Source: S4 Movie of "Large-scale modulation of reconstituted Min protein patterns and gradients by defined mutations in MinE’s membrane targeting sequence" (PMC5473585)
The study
The authors rebuild the E. coli Min system outside cells from purified MinD, MinE and ATP on membranes of E. coli lipids. MinD binds the membrane with ATP; MinE stimulates MinD's ATPase so that MinD comes off. They alter MinE's membrane targeting sequence and film the proteins on flat membranes and in cell-shaped chambers.

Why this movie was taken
It is one of several films of the mutant MinE L3E (leucine 3 changed to glutamate, which impairs MinE's membrane binding) in a chamber. There are no living cells: the rod-shaped object is a membrane-coated PDMS microcompartment, 35 µm long, 10 µm wide and 10 µm deep (it can look smaller in lower planes). Single-channel confocal time-lapse, shown in grey: the signal is eGFP-MinD (20% of the MinD). MinE is unlabelled. 1 µM MinD and 1 µM MinE L3E, as concentrations before excess buffer was removed. The movie covers 4 min in 121 frames, so about 2 s apart. Scale bar 5 µm.

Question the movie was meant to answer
How does MinD signal distribute over time in a cell-shaped compartment when MinE carries the L3E mutation?

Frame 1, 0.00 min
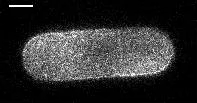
In this cell-free system, MinD and MinE share a membrane-coated, rod-shaped chamber and compete over where MinD sits. ATP-bound MinD dimerises and inserts its amphipathic helix into the lipid, recruiting more MinD; MinE then binds it, triggers ATP hydrolysis and sends MinD back into solution, where it must exchange ADP for ATP before rebinding. In chambers with wild-type MinE, this cycle drives pole-to-pole oscillation (PMC4215534). Wild-type MinE can also hold on to the membrane through its targeting sequence, lingering to catch further MinD (PMC6922632). L3E weakens that grip, presumably leaving MinE able to be recruited by MinD, so the film tests whether patterning needs it.

At this moment MinD is unevenly distributed, on opposite halves of the two long walls. eGFP-MinD forms a thin, bright line along one half of one wall, toward the adjacent cap, as expected for membrane-bound protein, and a somewhat fainter rim along the other half of the facing wall; the remaining halves are nearly bare. A haze fills the interior beside each rim and dims near the middle. It could be soluble MinD or MinD on membrane below the focal plane. MinD is therefore not confined to one pole, but one frame cannot distinguish a travelling pattern from a static asymmetry.

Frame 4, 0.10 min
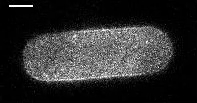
MinD's membrane zones are travelling along the walls, which rules out a purely static asymmetry. On the wall that first carried the bright line, eGFP-MinD fades from the adjacent cap while the line extends several micrometres toward the opposite cap, reaching its near corner within 6 s. On the other wall, MinD leaves the shoulder of that opposite cap as its membrane line extends past mid-length the other way. Both shifts follow the same sense around the perimeter, suggesting circulation rather than pole-to-pole exchange, though no full circuit is visible yet.

Probably MinD-ATP binds cooperatively at each leading side while MinE L3E accumulates and strips it off behind, so the zone moves without individual molecules having to slide along. This suggests that weakened MinE membrane binding still permits dynamic patterning. The interior haze shifts too, which may include newly released MinD or out-of-focus membrane.

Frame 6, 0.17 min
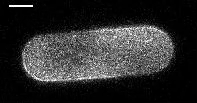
MinD's two membrane zones now turn from the long walls onto the caps, strengthening the case for circulation around the perimeter. On the first wall, eGFP-MinD's leading side rounds the corner and lines the lower part of the cap ahead, while its trailing side retreats toward mid-length. On the opposite wall, MinD clears from the half nearer that same cap as its other zone reaches the far shoulder and starts along the far cap. Front and rear each shift roughly 4–6 µm in 4 s, about 1 µm/s or slightly more.

The curved ends therefore do not halt binding at the front, where MinD-ATP probably recruits more MinD as MinE L3E releases it behind. Two zones moving in opposite directions on facing walls fit rotation better than simple pole-to-pole exchange, though a full circuit has yet to be seen. The interior dims off-centre, perhaps reflecting MinD loss from out-of-focus membrane or local soluble depletion.

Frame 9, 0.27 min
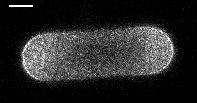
MinD has now withdrawn from the long walls and occupies both caps at once, as MinE-driven release outpaces binding along the middle of the chamber. On the first wall, eGFP-MinD's line weakens along much of its length and is largely gone within about 4 s; the opposite wall clears toward the far cap. Meanwhile the fronts keep advancing in the same rotational sense: one zone rounds its cap to the opposite shoulder, and the other lines the far cap down to the first wall's shoulder.

The rears clear faster than the fronts advance, so the zones shorten. Probably MinE L3E reaches a high enough ratio to MinD to dislodge it over a broad stretch, while released MinD recharges with ATP and feeds binding elsewhere. The dim central interior suggests that membrane outside the focal plane has cleared too.

This nearly symmetric two-cap state could also belong to a pole-to-middle oscillation, so rotation, though favoured by the skewed route here, remains unproven.

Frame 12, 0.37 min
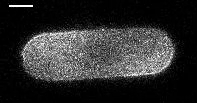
MinD leaves both caps by one side only, which strongly favours rotation over the pole-to-middle alternative I left open. That alternative would send MinD toward the centre along both walls. Instead, the zone that came off the first wall climbs around its cap and extends several micrometres along the opposite wall, while the lower part of that cap loses its eGFP-MinD line. At the far cap, MinD clears from the shoulder it entered by, and its front runs onto the first wall. Fronts and rears move about 1–1.5 µm/s.

MinD has thus returned to roughly its opening arrangement after about 22 s, as if the zones had swapped walls. Probably each front advances into membrane with little bound MinE L3E, while the stripped membrane behind stays refractory until MinE leaves, fixing the direction. The interior haze tilts with the zones, probably from MinD on the chamber floor; comparable chambers are open to air above and have no upper membrane (PMC4215534). Weakened MinE binding has therefore not abolished coordinated travel.

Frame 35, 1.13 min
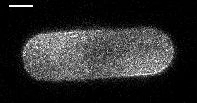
The MinD–MinE L3E cycle sustains itself, and each half of the chamber carries its own rotating wave. eGFP-MinD sweeps around a pivot about 6.5 µm from each end, taking in the floor as well as the rim, and both waves turn in the same sense, once every 23 s. MinD is therefore back in nearly the arrangement it had 46 s earlier, two turns ago, on opposite halves of the two long walls. At mid-length the arms of the two waves join into one band across the chamber that brightens nearly at once and then gives way to MinD in the two caps.

Read along the rim alone, this looks like two zones half a perimeter apart that swap places each turn, averaging about 1.6 µm/s. Because the arms merge, the film cannot say whether a zone continues along its wall or around its own half.

The steady rhythm shows no sign of ATP running short. Recharged MinD probably keeps rebinding ahead of each arm while MinE L3E clears its rear. Along the long axis alone this would resemble pole-to-middle oscillation, but the motion is rotational. Weakened MinE membrane binding thus permits sustained patterning.

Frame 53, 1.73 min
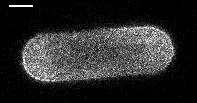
The MinD–MinE L3E cycle keeps running at the same pace and in the same direction. eGFP-MinD draws level on the facing walls at mid-length as both caps empty, then enters opposite caps by the same shoulders as before. Each turn again takes about 23 s, with no clear loss of contrast or extra zones, so weak MinE membrane binding still supports a stable rhythm and ATP does not appear limiting.

MinD's interior haze moves with the wall zones, filling the middle as they pass and leaving it dim once they reach the caps. Soluble protein should even out across a 10 µm width within seconds, so haze that stays tilted between the walls and turns in step with the rim is probably largely MinD bound to the floor below focus. Each wall line would then be the edge of a broader wave spreading over the floor.

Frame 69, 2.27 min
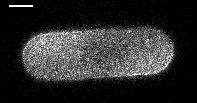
The MinD–MinE L3E cycle has not changed in kind. The two waves keep turning in the same sense, and the chamber returns to the same arrangement of occupied opposite wall halves after about 23 s. The interval covers roughly one and a half turns. eGFP-MinD leaves the caps for the facing walls, fills mid-length as both caps dim, refills the caps from the shoulders, and exits again by the far side. With no reversal or lost wave, binding ahead and MinE-driven release behind probably remain balanced, and ATP still appears sufficient.

MinD draws a crisp membrane line on both long walls when a zone passes, standing roughly a quarter above the signal just inside. The two waves therefore load the facing walls to nearly the same degree, and the slight advantage of one wall is small enough to come from slope or focus.

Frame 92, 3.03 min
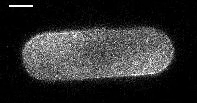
The MinD–MinE L3E cycle remains in the same regime: after about 46 s, two turns of each wave, eGFP-MinD is back on opposite halves of the facing walls. In the latest turn MinD again joins across mid-length, fills both caps and leaves by the far shoulders, in the same sense and still in about 23 s.

MinD rounds each cap, about 14 µm of rim, in some 9 s, and follows the facing wall at a similar 1.4–1.5 µm/s. The curved ends therefore neither stall nor reflect it. The first wall behaves differently: roughly 9 µm of its middle fills and clears within 2–3 s, against 6–7 s for the same length elsewhere. Single MinD molecules need not travel that fast. Probably the broad band spanning mid-chamber meets this wall almost broadside, so MinD binds and leaves along the stretch nearly together. Front speed along the rim is thus set partly by how the floor wave meets the wall, not only by local rebinding and MinE-driven release.

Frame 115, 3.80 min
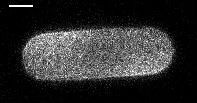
The MinD–MinE L3E cycle ends this interval in the regime it entered early on. After about 46 s, eGFP-MinD again occupies opposite halves of the facing walls. In the latest turn of about 23 s, MinD joined across mid-length, lined both caps and left by the far shoulders in the same sense. Each wave has made roughly ten turns in 3.8 min with no slowing or reversal, so neither ATP nor active protein seems to be running out. The contrast between filled and cleared membrane has slipped by about a tenth, mainly because cleared membrane stays slightly brighter while average signal holds. Clearing may be a little less complete, or focus may have drifted.

Many small eGFP-MinD spots, the brightest about 1.5 µm inside one wall, stay fixed while the membrane around them fills and clears. They are probably aggregates or lipid deposits on the floor, and passing waves are not visibly pinned there.

The two zones on the rim sit half a perimeter apart, about 37 µm. In the study's wild-type film, a chamber of this size holds one pole-to-pole oscillation of about 130 s, so weak MinE membrane binding may shorten the spacing enough for two waves. Strong membrane anchoring by MinE is evidently not essential for sustained, directional patterning.

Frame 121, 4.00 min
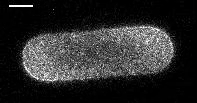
The MinD–MinE L3E cycle carries MinD through one more passage of the middle and into the caps, still in the same sense and still running as the film stops. Over about 6 s, eGFP-MinD empties from both caps and fills the mid-length walls and interior. It then lines opposite cap shoulders while the centre darkens. The rim pattern shifts roughly 20 µm in 12 s, matching the average of about 1.6 µm/s, so binding ahead and MinE-driven release behind probably remain balanced.

The brightest fixed spot stands out again as MinD leaves the membrane around it, supporting an immobile deposit.

MinD crosses mid-length on both walls every 23 s, so averaged over the film the rim is almost as bright there as at the caps. The interior does keep a shallow minimum, about a quarter dimmer at the centre than near the ends, because MinD spends less of each turn between the two pivots. Pole-to-pole oscillation with wild-type MinE makes a pronounced minimum in such chambers (PMC4215534), the gradient that places the division site in cells. This pattern would therefore probably mark mid-chamber less sharply. L3E spares rhythm and direction here, but one chamber cannot show whether it causes this pattern type.

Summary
MinD-ATP binds the membrane cooperatively. MinE, recruited by MinD, triggers ATP hydrolysis and release, and MinD must exchange nucleotide before rebinding. Here MinE L3E drives this cycle as two rotating MinD waves, one in each half of the chamber, turning in the same sense about pivots roughly 19 µm apart. At 0.00 min eGFP-MinD occupied opposite halves of the facing walls. By 0.27 min it lined both caps with the middle dim, and by 0.37 min it had left each cap by the shoulder opposite its entry, which favoured rotation over pole-to-middle oscillation. Each turn took about 22.8 s throughout, and the near-opening arrangement recurred at 1.13 and 3.03 min. On the rim this reads as two zones half a perimeter apart, averaging 1.6 µm/s. The kymograph shows eleven evenly spaced MinD passages at one mid-length site to 4.00 min, so ATP was probably not limiting. Wall contrast fell by about a tenth with steady mean signal, which points to less complete clearing or focus drift rather than bleaching. Binding ahead and MinE-rich rears probably propel the waves, but MinE is unlabelled.

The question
With MinE L3E, MinD keeps redistributing in a regular, directional pattern: two same-handed waves that fill both caps together, then the walls and middle, rather than alternating between poles. The movie answers this clearly for the imaged plane of this chamber. The 0.10–0.37 min sequence establishes the route, 1.13 and 3.03 min show recurrence, and 4.00 min shows it still running. The single-site kymograph confirms the rhythm but alone could not exclude pole-to-middle oscillation. Strong MinE membrane binding is not essential for sustained patterning. The study's wild-type film, in a chamber of the same size, shows one pole-to-pole oscillation of about 130 s, so L3E may speed and shorten the pattern. L3E does not dictate the type: its other films show opposite-handed rotations (about 22 s), travelling waves (about 17 s) and pole-to-pole movement (about 72 s). Min proteins also form spiral rotations in other closed chambers (PMC5217063). Each film is one chamber, so how often each type occurs stays open here.

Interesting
1. MinD disappears more abruptly than it builds up everywhere on the rim: the middle part of the fall takes about 3.4 s, against 5.1 s for the rise. MinE L3E may accumulate until release becomes collective. Confident of the asymmetry, less of the cause. Test with labelled MinE and faster imaging.

2. Two same-handed pivots keep their places and never reverse, yet another L3E chamber carries opposite-handed ones. Handedness is therefore probably set by how the pattern starts, then held by refractory, MinE-rich rears. Confident of the pivots, less of the cause. Vary chamber length and MinE concentration, and score handedness across many chambers.

3. The interior haze turns with the rim without a clear lag, and the middle of one wall fills almost in unison. Each wave probably spreads over the chamber floor and meets that wall broadside, though soluble MinD may contribute. Moderately sure. Fast z-stacks or TIRF at the floor would separate membrane-bound from soluble MinD and show the wave's shape.

